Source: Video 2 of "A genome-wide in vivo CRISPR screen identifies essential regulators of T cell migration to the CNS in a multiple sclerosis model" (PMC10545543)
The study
The authors transfer T cells reactive to myelin basic protein into Lewis rats, which causes a multiple sclerosis-like disease (EAE), and test which genes affect T cell entry into the central nervous system.

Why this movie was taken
It compares control T cells (BFP, shown lilac/magenta) with Grk2-knockout T cells (EGFP, green), injected together in equal numbers and filmed in the spinal cord leptomeninges of a living, anaesthetised rat by two-photon microscopy. Blood plasma is grey (intravenous Texas Red dextran); white dashed lines outline blood vessels. Each frame is a maximum projection of a stack about 100 µm deep. The printed clock runs from 0.00 to 28.38 min over 63 frames, about 27 s apart. Scale bar 50 µm.

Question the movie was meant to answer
Where are control and Grk2-knockout T cells relative to the blood vessels, and how do they move?

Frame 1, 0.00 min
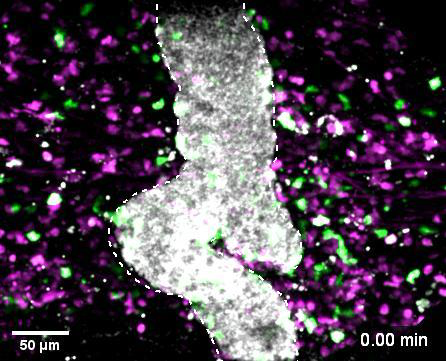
In this inflamed spinal cord leptomeninx, myelin-reactive T cells meet the endothelium of a large branching vessel, about 80 µm wide, presumably a vein. In EAE generally, T cells roll on and are arrested through α4-integrin and chemokine signals, crawl along the luminal wall, cross it, then patrol among perivascular phagocytes that present antigen. GRK2 phosphorylates activated G-protein-coupled receptors and so desensitises them. One such receptor is S1PR1: in other work, circulating T cells without GRK2 resist its desensitisation in S1P-rich blood and enter lymph nodes poorly (PMC7913175). The experiment therefore asks whether T cells lacking GRK2 attach but fail to exit.

Infiltration is already well advanced: many T cells lie in the tissue on both sides of the vessel. BFP control cells outnumber EGFP knockout cells there by nearly three to one, although equal numbers were injected. Within the vessel outline the balance reverses: many knockout cells lie on or along the vessel, some at its margin, and few control cells stand out there. This fits impaired exit, but the projection cannot separate luminal cells from those above or below, and bright plasma may hide cells. Knockout cells do occur outside, some elongated, so any block is incomplete. Dextran-filled bodies in the tissue are probably phagocytes that took up leaked plasma. Motility cannot yet be judged.

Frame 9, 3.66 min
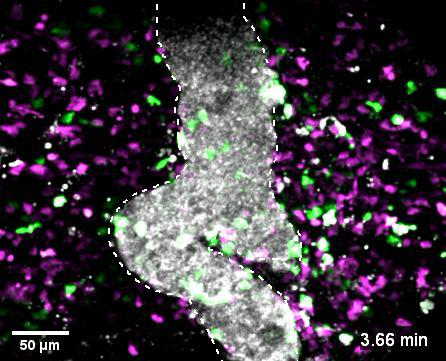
T cells of both genotypes are motile in the tissue, so loss of GRK2 does not abolish movement once a cell is outside. A knockout cell well away from the vessel stays nearly in place, then advances roughly 20 µm toward it in the last minute or so. Beside the branch, a stretched knockout profile shortens into two compact bodies, either separate cells or one cell retracting over its neighbour. Most dextran-laden phagocytes hold position meanwhile, so this is migration rather than tissue drift. The pauses probably include phagocyte contacts, as in other EAE imaging.

At the vessel wall, knockout cells overlap the outline from both sides. Two bright bodies in the tissue slide up along the trunk from about 1.4 min, and the leading one joins knockout cells at the trunk margin by 3.2-3.7 min. At the outer bulge, a knockout profile reaches past the outline near 1.8 min and is largely back inside by 3.7 min. A profile spanning the wall is therefore not proof of exit. Several other knockout cells persist on the vessel over successive frames, so they are attached rather than carried by blood. As the plasma signal dims along the whole vessel, it uncovers more knockout cells than control cells, although a few control cells do appear near the fork. Masking alone probably does not explain why control cells are scarce there.

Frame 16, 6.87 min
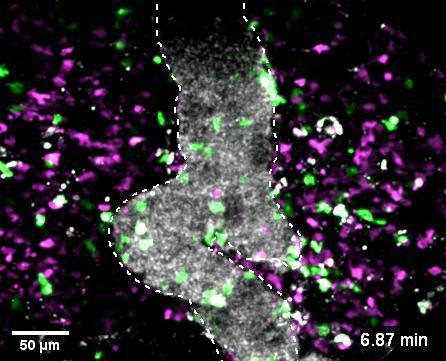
The vessel-associated knockout cells are crawling, so losing GRK2 spares both adhesion and locomotion on the wall. Two of them move together up the main trunk, away from the fork, covering about 27-29 µm in 3.2 min, or 8-9 µm/min. This lies within the 5-15 µm/min reported for intravascular T cell crawling (PMC5387098). Others edge inward from the trunk margin, so headings differ and flow is not simply sweeping them along. A control cell crawls up from the fork somewhat faster, at about 12 µm/min. For one frame, at 5.95 min, a beaded knockout streak about 50 µm long lies where the trunk meets the bulge, probably one faster cell, rolling or detached, caught at successive depths.

A first candidate exit appears at the outer bulge. A knockout cell at the margin stretches across the outline from about 4.6 min, and a compact body lies mostly outside by 5.0-6.9 min. It may be crossing, or only lying over the wall, because luminal position is inferred. If there is an exit defect, it probably acts after crawling, at diapedesis, as failed S1PR1 desensitisation would predict.

In the tissue, a knockout profile near a dextran-bright cell stretches to about 27 µm, then shifts toward the vessel as its rear pulls away, although an overlapping neighbour may add to its length. Knockout cells also rearrange just outside the fork, but no crossing can be traced there.

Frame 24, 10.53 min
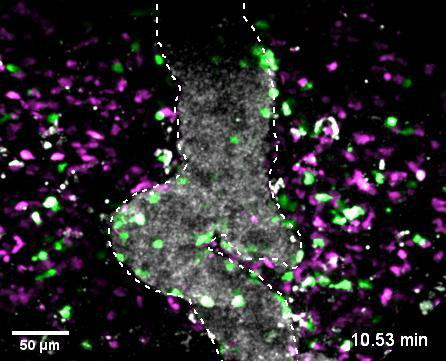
The candidate exit at the outer bulge reverses: the Grk2-knockout body outside at 6.9 min slides back across the outline and lies inside by about 9.2 min, so it probed the wall or merely overlapped it. At the trunk margin, a knockout body spanning the outline detaches into the tissue from 8.7 min and lies roughly 10 µm off by 10.5 min. Knockout cells had joined that clump from the tissue side earlier, so this is not clear exit.

Crawling continues in both genotypes. One knockout cell moves about 20 µm down to the fork, the clump at the trunk margin shifts about 20 µm up the wall, and one of the trunk pair turns aside to the margin. The control cell from the fork crawls a further 30 µm or so toward the corner between trunk and bulge, at about 11 µm/min, then fades near 10 min, so its exit cannot be judged. A beaded knockout streak in the trunk at 9.61 min, in one frame only, is probably a fast-moving cell.

In the tissue, the stretched knockout cell draws in its rear by nearly 20 µm in under 2 min and merges with knockout neighbours around a dextran-bright cell; one compact cell later separates toward the vessel. That partner has itself travelled about 26 µm since the start, so it may be a motile antigen-presenting cell or a bright T cell rather than a fixed phagocyte. Antigen scanning remains a guess. Just outside the fork, knockout cells spread from a clump into a row leading away from the vessel.

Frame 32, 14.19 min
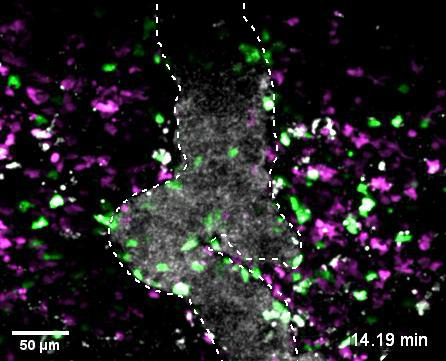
At the outer bulge, Grk2-knockout cells reach across the vessel outline for a third time, so repeated probing or overlap is likelier than steady exit. They gather against the margin by about 12 min, and by 14.2 min a pointed profile spans the outline and extends roughly 13 µm into the tissue. A leading edge entering the perivascular space would look like this, but the two earlier excursions at this place retracted, and in projection the cell could lie over the wall.

Elsewhere on the vessel, crawling continues without visible exit. Two knockout cells in the lower branch diverge to opposite margins at about 7-8 µm/min; one joins a clump at the wall. In the trunk a lone cell ends only 11 µm nearer the fork. A faint control streak crosses the trunk in one frame, at 12.82 min, probably a cell moving too fast to be crawling, so control cells still pass through this vessel.

In the tissue, a knockout cell leaves a cluster of control cells and dextran specks, stretches and branches, and meets the motile dextran-bright cell by about 13.3 min. Both partners were moving, so this is an encounter between migrating cells; serial scanning of fixed phagocytes is not shown. Nearer the vessel, other knockout cells elongate just outside the wall, one beside a stationary dextran-filled phagocyte.

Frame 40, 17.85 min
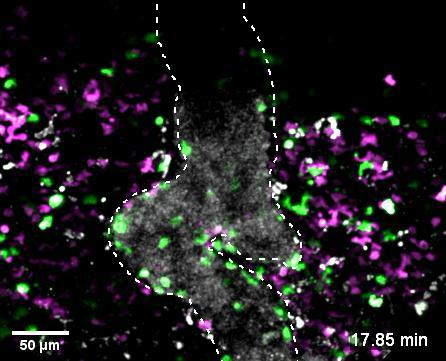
The latest outward excursion at the outer bulge did not go through. The Grk2-knockout profile spanning the outline at 14.2 min withdraws by about 15.6 min, leaving a compact body just inside. An aborted probe of the wall is one reading, which would suit weakened reverse migration after failed S1PR1 desensitisation, but a projected overlap could look the same.

Another knockout cell crosses the outline in the opposite direction. Starting in the tissue beside the trunk's stationary phagocyte, it spans the outline at 14.7-15.1 min and lies faintly over the vessel by 16.0 min, some 10 µm within the outline. It either re-entered or moved above or below the vessel, which shows how easily projection mimics crossing.

Crawling remains intact: one knockout cell climbs the trunk, then turns sideways to its margin, covering roughly 35 µm by 17.4 min (about 11 µm/min), and stays inside. Another moves toward the fork while fading, perhaps leaving the imaged depth, since the upper field dims too.

At the side branch's rim, a knockout cell elongates along the wall, rounds, then by 17.4 min knockout signal straddles the outline, though a neighbour outside may be joining it.

In the tissue, a knockout cell near the wall rounds up, then spreads branched protrusions, while another curls around control cells. Both genotypes therefore share the same tissue sites.

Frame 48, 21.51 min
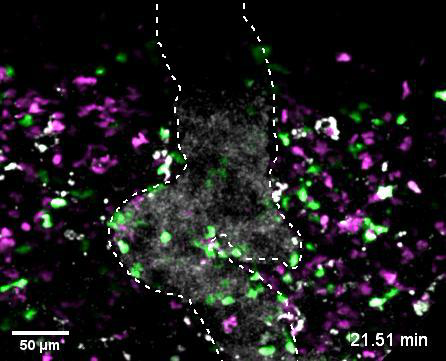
A Grk2-knockout cell gives a new candidate exit at the corner where the trunk meets the bulge. It is first visible as a faint profile at the inner edge of the wall near 20.1 min, brightens as it spans the outline around 21.1 min, and by 21.5 min reaches the dextran-filled phagocytes outside. This could be slow diapedesis, but the brightening also fits a cell rising from beneath the vessel.

The clearest track across an outline runs the other way and belongs to a control cell. It leaves a dextran-filled body just outside the lower branch, spans the outline by 18.8 min, and lies about 20 µm inside by 21.5 min. Since a tissue cell would rarely be expected to re-enter blood, it probably crawls over or under the vessel.

The side-branch candidate is not borne out: by about 20.1 min it resolves into one cell that stays compact inside and a separate body just outside, so it was probably two neighbours. Attached knockout cells meanwhile alternate between arrest and crawling. A lone one in the bulge shifts only about 5 µm, firm adhesion rather than rolling, while others crawl from the inner lip into the lower branch and stay within its outline.

In the tissue near the wall, the "branched" knockout cell separates into about three motile bodies, so I probably mistook a cluster for one cell's protrusions.

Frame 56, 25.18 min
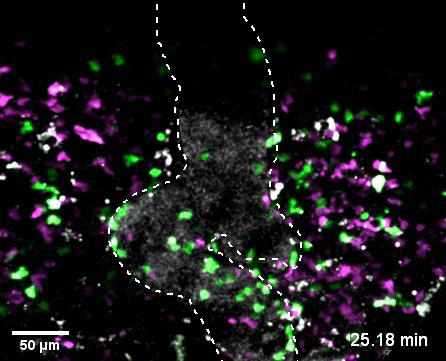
The Grk2-knockout cell that spanned the trunk-bulge corner at about 21 min goes on into the tissue, making this the most complete candidate exit so far. It sits among dextran-filled phagocytes from about 22 to 23.3 min, then stretches and travels roughly 25 µm away by 25.2 min. Extravascular motility therefore remains intact without GRK2, and any exit block is incomplete, although the cell could have risen from beneath the vessel rather than left its lumen.

A weaker candidate lies at the shoulder where the trunk widens into the side branch. A faint knockout profile inside approaches the wall from about 22 min and straddles the outline by 23.4-23.8 min, and a brighter profile lies just outside by 24.7 min. A knockout neighbour already outside may have merged with it.

Elsewhere, knockout cells keep crawling inside: one leaves the inner lip and crosses about 25 µm into the bulge. The bulge-margin group reaches over the outline again near 23 min but remains largely inside. At the trunk's opposite margin, a knockout cell from the tissue side shifts onto the wall at about 22.4 min and stays there, the reverse of exit.

The control cell over the lower branch keeps migrating, about 15 µm further across, so it is not firmly arrested. Another control cell at the fork's inner lip hardly moves from about 22 min.

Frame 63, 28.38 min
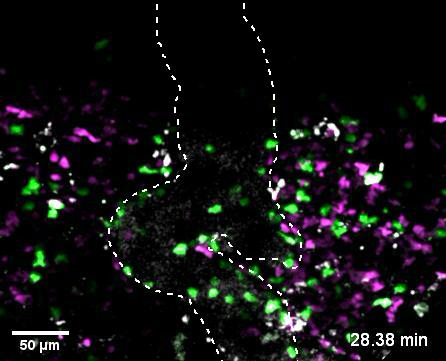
Grk2-knockout cells are still attached and crawling at the end of the recording, which fits poor exit after normal adhesion. One crosses the widened vessel by about 25 µm, fastest after 26.5 min. Another creeps some 20 µm down the inside of the trunk wall at about 9 µm/min, and one from the lower branch reaches the fork's inner lip. A control cell there has scarcely moved through this interval, so control cells too can arrest on the vessel. They remain few, however, even though the plasma that could hide them has lost more than 90% of its starting signal. The fading upper field means that losses there are not evidence of exit.

The shoulder candidate stays just outside the wall without moving off, so exit there remains possible but unproven. At the side branch's tip, a knockout cell outside at 26.5 min disappears as an elongated profile appears inside by 27.5 min. It may have re-entered or climbed over the vessel, or this is a different cell.

Overall, knockout cells persist on the vessel while control cells dominate the tissue. This supports GRK2 acting at diapedesis, presumably through S1PR1, but the movie does not test the receptor. The tissue ratio is less lopsided by the end because BFP control cells fade from detection faster than EGFP cells, so it should not be read as knockout cells catching up.

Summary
Myelin-reactive T cells reach the CNS by adhering to leptomeningeal vessels, crawling on the wall, crossing it and patrolling among phagocytes. At 0.00 min infiltration was already advanced, with control cells dominating the tissue. Grk2-knockout cells remained vessel-associated throughout. Active ones crawled at roughly 7-11 µm/min in differing directions, with frequent pauses, so they retain attachment and locomotion. A control cell crawled on the vessel at about 10 µm/min (3.7-9.6 min), and another stayed arrested at the fork (22-28 min).

Many profiles met the vessel outline, in both directions. At the outer bulge, knockout cells reached out repeatedly (near 1.8, 5-8 and 12-15 min) and each time withdrew. The side-branch candidate at 17.4 min was probably two cells. The most complete candidate exit was a knockout cell at the trunk-bulge corner, which spanned the wall at 21.1 min and was some 25 µm beyond the phagocytes outside by 25.2 min. Knockout cells also passed from tissue onto the vessel (14.7-16.0 and 22.4 min), as did a control cell (17.9-21.5 min).

A likely explanation is that, without GRK2, S1PR1 is not desensitised in S1P-rich blood, so cells arrest and crawl but cross poorly. Reduced entry of GRK2-deficient T cells into lymph nodes, restored when S1P is lacking, is a precedent (PMC7913175). The movie does not test that receptor. Progressive fading, strongest in the upper field, limits late comparisons.

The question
For position the movie gives a clear relative answer. In the tissue, knockout and control cells number roughly 56 to 165 at 6.87 min and 45 to 105 at 21.51 min. Within the vessel outline the order reverses, about 28 to 6 and 29 to 7. Masking by plasma does not explain this, because control cells stay few there (about 6 against 30) at 28.38 min, when plasma signal is nearly gone. In the study's earlier-stage movie, both genotypes lie on the vessels, with control cells about twice as numerous; control cells are outside from the start, and knockout cells are marked outside only late. The knockout excess on the vessel therefore fits retention.

For movement, vessel-associated knockout cells crawl or pause, and both genotypes move in the tissue. The few control cells followed on the vessel show no obvious difference in speed, but they are too few for a comparison.

The pattern supports impaired diapedesis, but no crossing is unequivocal in either genotype. A projection cannot separate luminal from overlying cells, and one vessel cannot establish an exit rate.

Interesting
A dextran-bright ring beside the trunk, on the side-branch side, stays in place and holds control signal for almost the whole recording. The signal dips only near 6-7.5 min, when knockout signal overlaps it. One control cell held or engulfed by a phagocyte is likelier than a series of visitors. Confidence is moderate; single z-planes and a phagocyte marker would test it.

One dextran-bright body in the tissue, which knockout cells met at 7-14 min, moves about 60 µm and changes shape. It may be a migrating antigen-presenting cell or an unusually bright T cell. Confidence is high for motility and low for identity; a myeloid marker and a T cell calcium reporter would help.

Knockout cells recur at the fork's inner lip and the outer bulge. These may be low-shear or chemokine-rich sites, or places where cells that cannot exit accumulate and probe. Confidence is moderate for recurrence and low for cause; map flow, adhesion molecules and chemokines.

Tissue-to-vessel movements in both genotypes could be re-entry drawn by S1P or, more simply, cells climbing over the vessel. Three-dimensional tracking with a labelled endothelium, with and without S1PR1 blockade, would test it.

